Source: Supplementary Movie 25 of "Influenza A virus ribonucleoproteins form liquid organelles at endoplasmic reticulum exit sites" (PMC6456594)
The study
The authors examine the cytosolic puncta, called viral inclusions, in which viral ribonucleoproteins (vRNPs: viral RNA bound by nucleoprotein NP and the polymerase) gather in infected cells. They film tagged vRNPs live and test the physical behaviour of the inclusions.

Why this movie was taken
It belongs to the basic description of inclusions in living cells. It shows one cell, very probably A549 (human lung epithelial line) infected with influenza A/Puerto Rico/8/34 (PR8), apparently without drug. vRNPs carry a GFP tag, shown in white on black. The paper uses two tagging systems, transfected GFP-NP plus PR8 infection or a PR8 virus encoding PA-GFP (PA is a polymerase subunit); the former is likely here, but the text available does not say. Exact time after infection is not given. Single panel; the printed clock runs from 0 to about 69 s over 213 frames (about 0.33 s apart). Scale bar 10 µm. Yellow text was added by the authors beside regions of interest.

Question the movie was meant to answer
How do individual viral inclusions behave over about a minute, and do they interact with one another?

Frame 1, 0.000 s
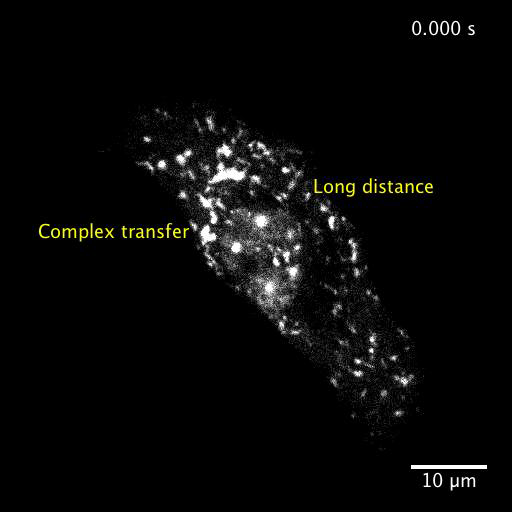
This cell is making influenza genomes and gathering them in its cytosol. From other work, the viral polymerase copies each of the eight RNA segments in the nucleus, where NP coats them to form vRNPs. These leave by CRM1-dependent export and associate with Rab11-bearing membranes derived from the recycling endosome. They concentrate in viral inclusions, which lack a delimiting membrane and probably bring different segments together before packaging at the plasma membrane. The movie asks whether inclusions are separate, static deposits or bodies that travel, touch and exchange material.

Infection is already past nuclear export, since GFP-tagged vRNPs fill the cytoplasm as dozens of puncta, with little diffuse signal between them. Small inclusions, mostly about 1 µm or less, are scattered toward both cell ends, while larger, irregular ones crowd beside the nucleus, including one about 5 µm long. Their uneven shapes could reflect inclusions caught joining or splitting, or simply clustered on membranes; one frame cannot tell. The hazy central region is probably the nucleus, still holding tagged protein; its bright foci could be nuclear or lie in cytoplasm above or below it. The authors mark a crowded flank for "complex transfer" and the opposite flank for "long distance", but neither event can be judged yet.

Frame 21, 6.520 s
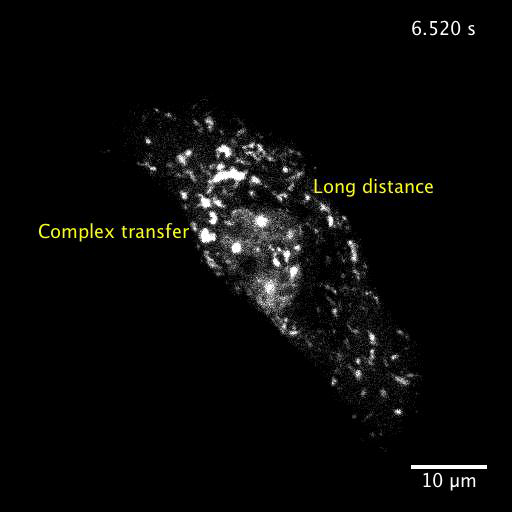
The cytosolic inclusions are already behaving as mobile, deformable bodies, while the largest ones mostly hold their place. On the "complex transfer" flank, the neighbouring inclusions beside the nucleus become more distinct over 6.5 s, and the lowest large one grows more compact as its ragged outline draws in. That could be material being pulled in or passed between neighbours, but projections tilting out of focus would look similar. On the opposite flank, a hooked cluster tightens into a short rod; I cannot identify a long-distance run yet.

Small inclusions toward the cell ends shift or change shape within seconds, probably as their Rab11 membranes are tugged along the cytoskeleton. One bright inclusion near the upper end dims over several seconds and is gone, more likely out of the focal plane than dissolved. The 5 µm inclusion persists, so its elongated form is not a momentary fusion shape. The bright foci over the nuclear haze barely move, which favours a nuclear location without proving it.

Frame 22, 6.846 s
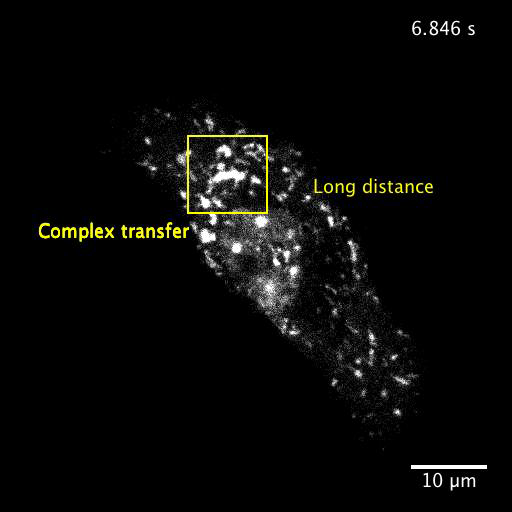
The inclusions have hardly changed in a third of a second, so any exchange of vRNPs between the large bodies is slower than this or too small to resolve here. The authors now frame the "complex transfer" site, which corrects my earlier reading: it centres on the 5 µm inclusion and its neighbours beside the nucleus, not on the compacting inclusion lower on the flank.

Within this site, the long inclusion keeps its shape and has a small round inclusion against its outer side and a fainter strand running from one end toward a close pair of inclusions. The strand is present in both frames, so it is not momentary flicker. It could be vRNP-bearing Rab11 membranes linking these bodies, or separate small inclusions lined up between them. Only seeing signal move along it, or a neighbour shrink as another grows, would show transfer.

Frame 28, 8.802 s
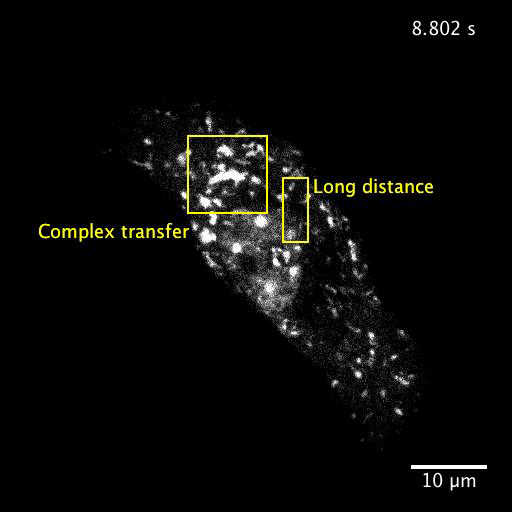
The large perinuclear inclusions stay in place over these two seconds while their smaller neighbours shift, so any rearrangement is happening at the margins rather than by whole bodies moving. The 5 µm inclusion keeps its length and remains separate from the inclusion above it, which changes from an arch into a fuller, broader mass. This fits a soft body or a rearranging cluster of vRNP-bearing membranes, though a small tilt would look similar. The strand toward the close pair is now fainter and more broken, which weakens the idea of a stable bridge. No neighbour has clearly shrunk or merged.

The newly framed "long distance" site is a sparse strip about 8 µm long, between the nuclear haze and the far cell edge. It holds only a few dim inclusions. One faint body has waited at the edge of the nuclear haze for at least two seconds and has only just begun to shift away from it, by less than 0.5 µm. vRNPs move along microtubules at about 1.5 µm/s on average in other work (PMC3120830), so crossing the strip could take several seconds.

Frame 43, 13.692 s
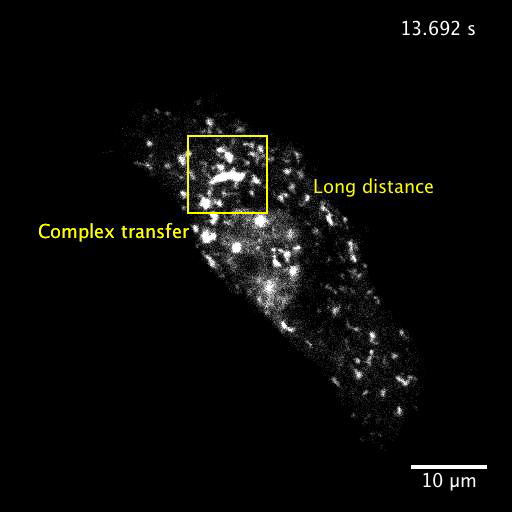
The "long distance" site now shows what is probably directed transport ending in a merger. The faint vRNP-bearing body leaves the edge of the nuclear haze, stretches lengthways as it goes, passes a side strand from another inclusion at about 10.8 to 11.4 s, and reaches the small inclusion near the outer end of the strip at about 12.4 s. That is roughly 5 µm at about 1.2 µm/s, within the range measured for vRNPs running along microtubules in other work (PMC3120830), so a motor pulling Rab11 membranes is likely. A thin trail links body and target at 12.1 s, and the target then looks broader and slightly brighter, with no separate body left. It probably took the newcomer in, though overlap in depth would look the same.

In the "complex transfer" site, the 5 µm inclusion keeps the short spur on its inner side that it has carried since about 3 s. It does not round up, so something, perhaps membranes or cytoskeleton, probably holds it elongated. The inclusion above it becomes two-lobed, without clearly separating.

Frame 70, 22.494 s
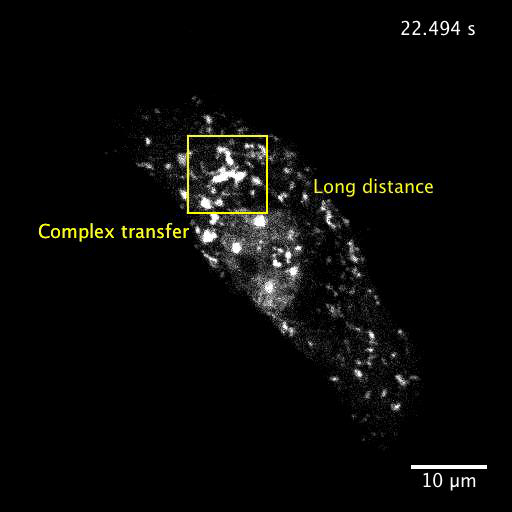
The neighbouring inclusion in the "complex transfer" site now reaches the 5 µm inclusion and stays linked to it, the best sign so far that large bodies interact. By 15 s the two-lobed inclusion above has stretched into a column pointing at the long one, and from then to 22.5 s a bridge of intermediate GFP-vRNP signal joins them while the column bends and straightens. This could be docking or a fusion neck, but two bodies less than about half a micrometre apart, or overlapping in depth, would look the same. Neither body clearly loses or gains signal, so a held contact is shown better than a transfer.

The long inclusion meanwhile loses its smooth crescent and becomes knobbly, with a broader spur, and the small round inclusion on its outer side now looks joined to it as a bump. A stretched column that does not collapse into its partner fits vRNP-bearing membranes being pulled, or a soft body held under tension.

On the far flank, a rod-like cluster bends into a hook between about 16 and 22 s. The foci over the nuclear haze mostly hold their positions, so the cell as a whole has not drifted. One group of them outlines an open ring about 2 µm across from about 15 s.

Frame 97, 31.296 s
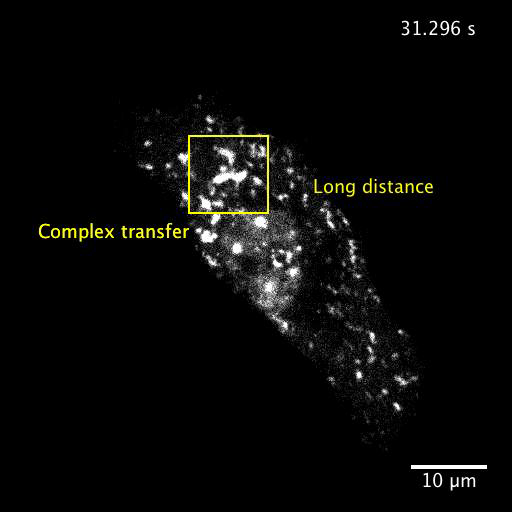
The column in the "complex transfer" site keeps its contact with the 5 µm inclusion for most of this interval and loosens it only at the end. Signal bridges the two without a break from 22.5 to about 30.6 s, so the link has now lasted some 15 s. Its lower end then thins, and by 31.3 s the column has drawn back into a thick arch with a weaker, but not empty, connection below. The long inclusion becomes a smoother bar over the same seconds, so some vRNPs may have passed across, but neither body gains or loses enough signal to prove it.

The small inclusion that looked joined as a bump is distinguishable again from about 27 s, so that contact was not a completed fusion. A link held for many seconds and then drawn thin points to material under tension, such as vRNP-bearing membranes pulled by the cytoskeleton, with tilt through focus as the alternative.

The open ring over the nuclear haze keeps its form, though the foci in it adjust their positions slightly. That suggests this group, unlike the steadier bright foci, may lie in cytoplasm over or under the nucleus. On the far flank, the hooked cluster opens into separate arms.

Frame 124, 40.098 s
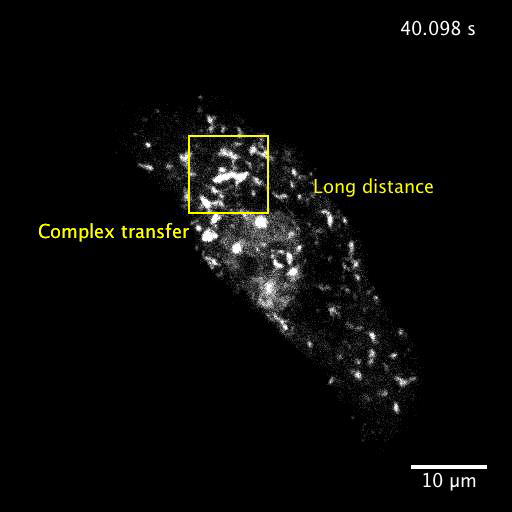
The upper inclusion's contact with the 5 µm inclusion is now reduced to a thin stalk, which shows a possible route for vRNPs between them. The bridge is at its weakest around 32 to 34 s, then appears as a narrow stem from about 34.5 to 37 s. It fades over 38 to 39 s, and by 40.1 s the upper inclusion is a smaller, sideways body with only faint, uneven signal below it.

The upper body loses roughly a tenth of its signal as the stalk fades, which would fit vRNPs passing down it, but the long inclusion does not grow. Drift out of focus or spreading into dim strands is equally possible. A thin link that narrows without pulling the two bodies together suggests a membrane tubule or filament under tension more than droplets flowing into one.

The ring over the nuclear haze persists, so it is a fairly stable arrangement. On the far flank, the separated arms gather back into a hook, again showing reversible remodelling.

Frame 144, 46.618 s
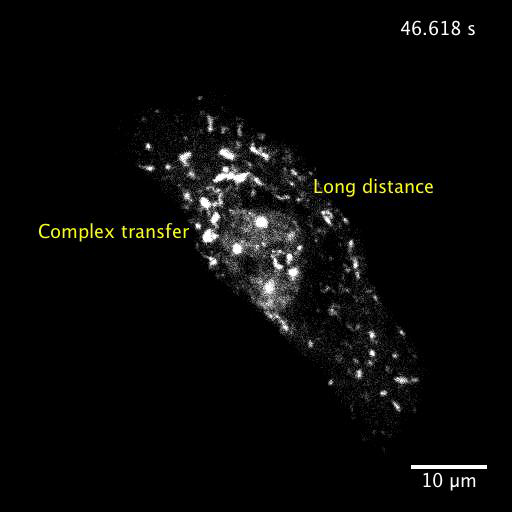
The 5 µm inclusion now parts from its upper partner and links to another neighbour, so contacts between inclusions seem to be changeable. The upper body, still irregular at about 42 s, gathers by 43.4 s into a bright rod about 2 µm long. Faint signal still joins the two until about 45.5 s, and only by 46.6 s is there a clear gap, ending some 30 s of continuous or near contact. The rod keeps most of its signal, so a wholesale handoff is unlikely, though a small transfer is still possible.

From about 44.3 s the long inclusion reaches, or overlaps, the small inclusion off its other end, most strongly near 45 s, with a thinning neck at 46.6 s. The neighbour has not been absorbed, so this could be tethering more than fusion. At the same moment a thin strand about 5 µm long becomes traceable from that neighbour past the nucleus toward the far flank. It is probably vRNPs strung along a membrane tubule or microtubule, and it would place both bodies on one shared track.

The close pair nearer the nucleus opens into a loop about 2 µm across from around 43 s, much like the persisting ring over the nuclear haze. vRNPs may be lining curved membranes there, but separate inclusions arranged in a circle would look the same. On the far flank, the hook also opens into a small loop. The authors' box ends here without a completed merger I can identify.

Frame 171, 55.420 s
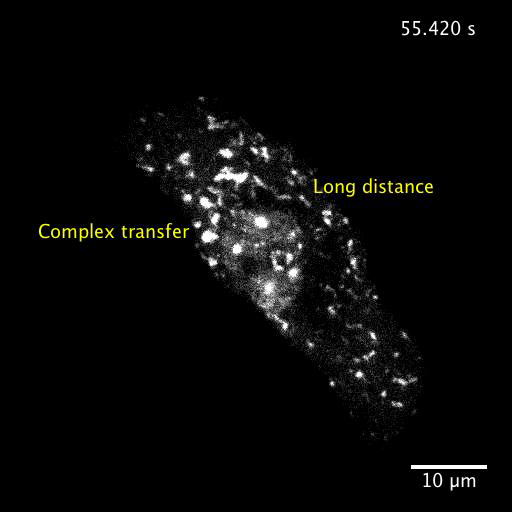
The 5 µm inclusion begins to take in a neighbour, while other inclusions divide or remodel around it. The small round inclusion on its outer side, seen apart from it for most of the movie, is still a distinct dot at about 54 s. By 55.4 s the gap between them is filling and the dot looks like a bump on the long body. It may be the start of fusion, but the same pair looked joined around 21 to 24 s and then separated, so one frame cannot settle it.

The opposite process may be under way in a rod-like inclusion between the 5 µm inclusion and the cell edge. It pinches into two lobes from about 49.5 s, and by 55.4 s two bright bodies lie side by side with weak signal between. This may be fission, perhaps by motors pulling on a shared membrane, though two abutting inclusions drifting apart would look the same.

The upper partner stays separate from the 5 µm inclusion, whose neck to the neighbour at its other end is no longer clear, which favours brief tethering there. Beyond that neighbour, the thin strand persists, and a small elongated inclusion settles in line with its outer end by about 54 s.

The loop beside the nucleus breaks into fragments and the far-flank loop resolves into two bodies, whereas the ring over the nuclear haze persists.

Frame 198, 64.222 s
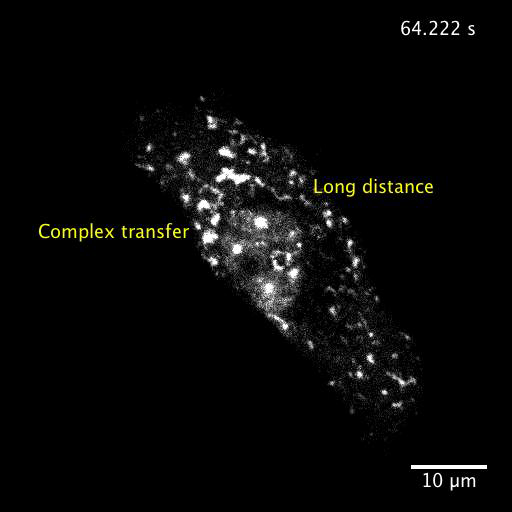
The 5 µm inclusion now fuses, as far as this view can show, with the small round inclusion on its outer side. The gap between them, still partly open at 55.4 s, fills steadily and is hardly detectable by 63.6 s, and from about 56 s the long body bends into a chevron at the join. In other work, these inclusions behave as liquid condensates that fuse, divide and slide along the endoplasmic reticulum (PMC10695400). This slow blending fits that, although stacking in depth is not excluded and the whole body still does not round up.

The pair that seemed to be dividing joins again into one body at about 57 to 59.5 s, then parts from about 60.5 s into an open U or box with weak signal between. So the earlier split was reversible, not a completed fission.

The long inclusion comes close to the small neighbour at its other end. From there the thin strand, about 5 µm long, is clearest at about 62 to 64 s. A gap remains between it and the small elongated inclusion beyond, which lies in line with it. A Rab11 membrane tubule or vesicles queued along a microtubule could give this line. I see no bright packet moving along it, so it shows a possible route, not transfer.

Beside the nucleus, the loop's fragments give way to a curved strand by 64 s. The ring over the nuclear haze has now lasted about 50 s, probably because its vRNPs line a stable structure.

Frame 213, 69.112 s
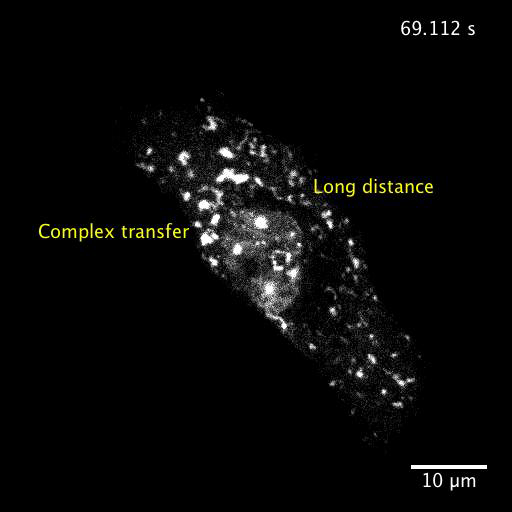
The 5 µm inclusion keeps the small inclusion it took in, so at least one contact in this cell ends as a merger that lasts to the end of the movie. The two show no measurable gap by about 68 s and form one bent body, which still does not round up. Other contacts stay loose: a gap again separates the long inclusion from the small neighbour at its other end, and the thin strand beyond dims around 66 to 67 s but can still be followed at 69 s. With no packet seen moving along it, the strand remains a possible route.

Beside the nucleus, the curved strand closes into a loop by about 65 s and stays nearly closed, attached to or overlapping a bright inclusion. Its return after breaking up favours vRNPs on a curved membrane over chance alignment, without proving it. Lower on that flank, a compact inclusion turns ragged and lobed from about 66 s, so the compaction I noted early on was also reversible.

Over the minute, anchored large bodies with restless edges, stretched links and occasional mergers look like soft, liquid-like inclusions containing membranes that the cytoskeleton pulls on. These are not rival ideas: in other work the inclusions are condensates with Rab11 vesicles inside (PMC10695400). GFP-vRNP signal alone cannot show the membranes or prove transfer.

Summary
Influenza vRNPs, assembled in the nucleus and carried by Rab11 membranes in other work, gather here in cytosolic inclusions that move and remodel within seconds. At 0 s, small GFP-vRNP inclusions are scattered toward both cell ends, and larger ones crowd beside the nucleus. One about 5 µm long stays anchored and elongated to the end, though its outline keeps changing. From about 8.5 to 12.4 s a faint body leaves the edge of the nuclear haze, runs roughly 5 µm at about 1.2 µm/s, a motor-like speed, and probably merges with a small inclusion. From 15 s the inclusion above the long one reaches it and stays linked until about 31 s; the link thins to a stalk at about 34.5–37 s and is gone by 46.6 s. The long inclusion's other end meets a small neighbour near 45 s without absorbing it. From about 55 s the long inclusion blends with a small round inclusion on its outer side and keeps it to the end. Elsewhere, hooks, loops and strands form and break. Soft inclusions pulled by the cytoskeleton probably explain this, but neither membranes nor filaments are labelled.

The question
The movie largely answers it. It clearly shows that inclusions behave differently: large perinuclear ones hold their place while changing shape, small ones shift within seconds, and at least one makes a fast, directed run (8.5–12.4 s). Inclusions very probably interact. Some contacts are reversible, best seen in the bridge at 15–31 s, the stalk near 35 s and the neck near 45 s. Two look like fusion: the end of the long-distance run at 12.4 s, and the small round inclusion joining the long one between 55 and 64 s. A rod between the long inclusion and the cell edge pinches from 49.5 s, rejoins at 57–59.5 s and parts again, so division here is reversible. The exchange of vRNPs through the longest-lived bridge is not shown, because neither large body clearly shrinks as the other grows. A single focal plane cannot separate contact from overlap.

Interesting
A ring about 2 µm across persists over the nuclear haze from about 15 s to the end, and a loop beside the nucleus re-forms by 65 s after breaking up. vRNPs may coat curved membranes, such as vesicles or the modified endoplasmic reticulum described in infected cells (PMC5680169). I am moderately sure of the rings, less of the cause. Z-stacks with Rab11 and ER markers would test it.

The long inclusion never rounds up, even after it takes in a neighbour. It may be a liquid condensate held by membranes inside it, as other work describes (PMC10695400), or a cluster of smaller inclusions. I am confident of the shape, unsure of the reason. Photobleaching half of it would help. The study's own movie descriptions report reduced movement with nocodazole and continued fusion and fission with latrunculin A, which points to microtubules more than actin.

Several bright foci over the nuclear haze barely move while cytosolic inclusions remodel. They could be nuclear stores of tagged protein; NP passes through nucleoli in other work (PMC8725578). I am fairly sure of their steadiness, not their location. A nuclear envelope marker, a nucleolar marker and viral RNA labelling would distinguish these.

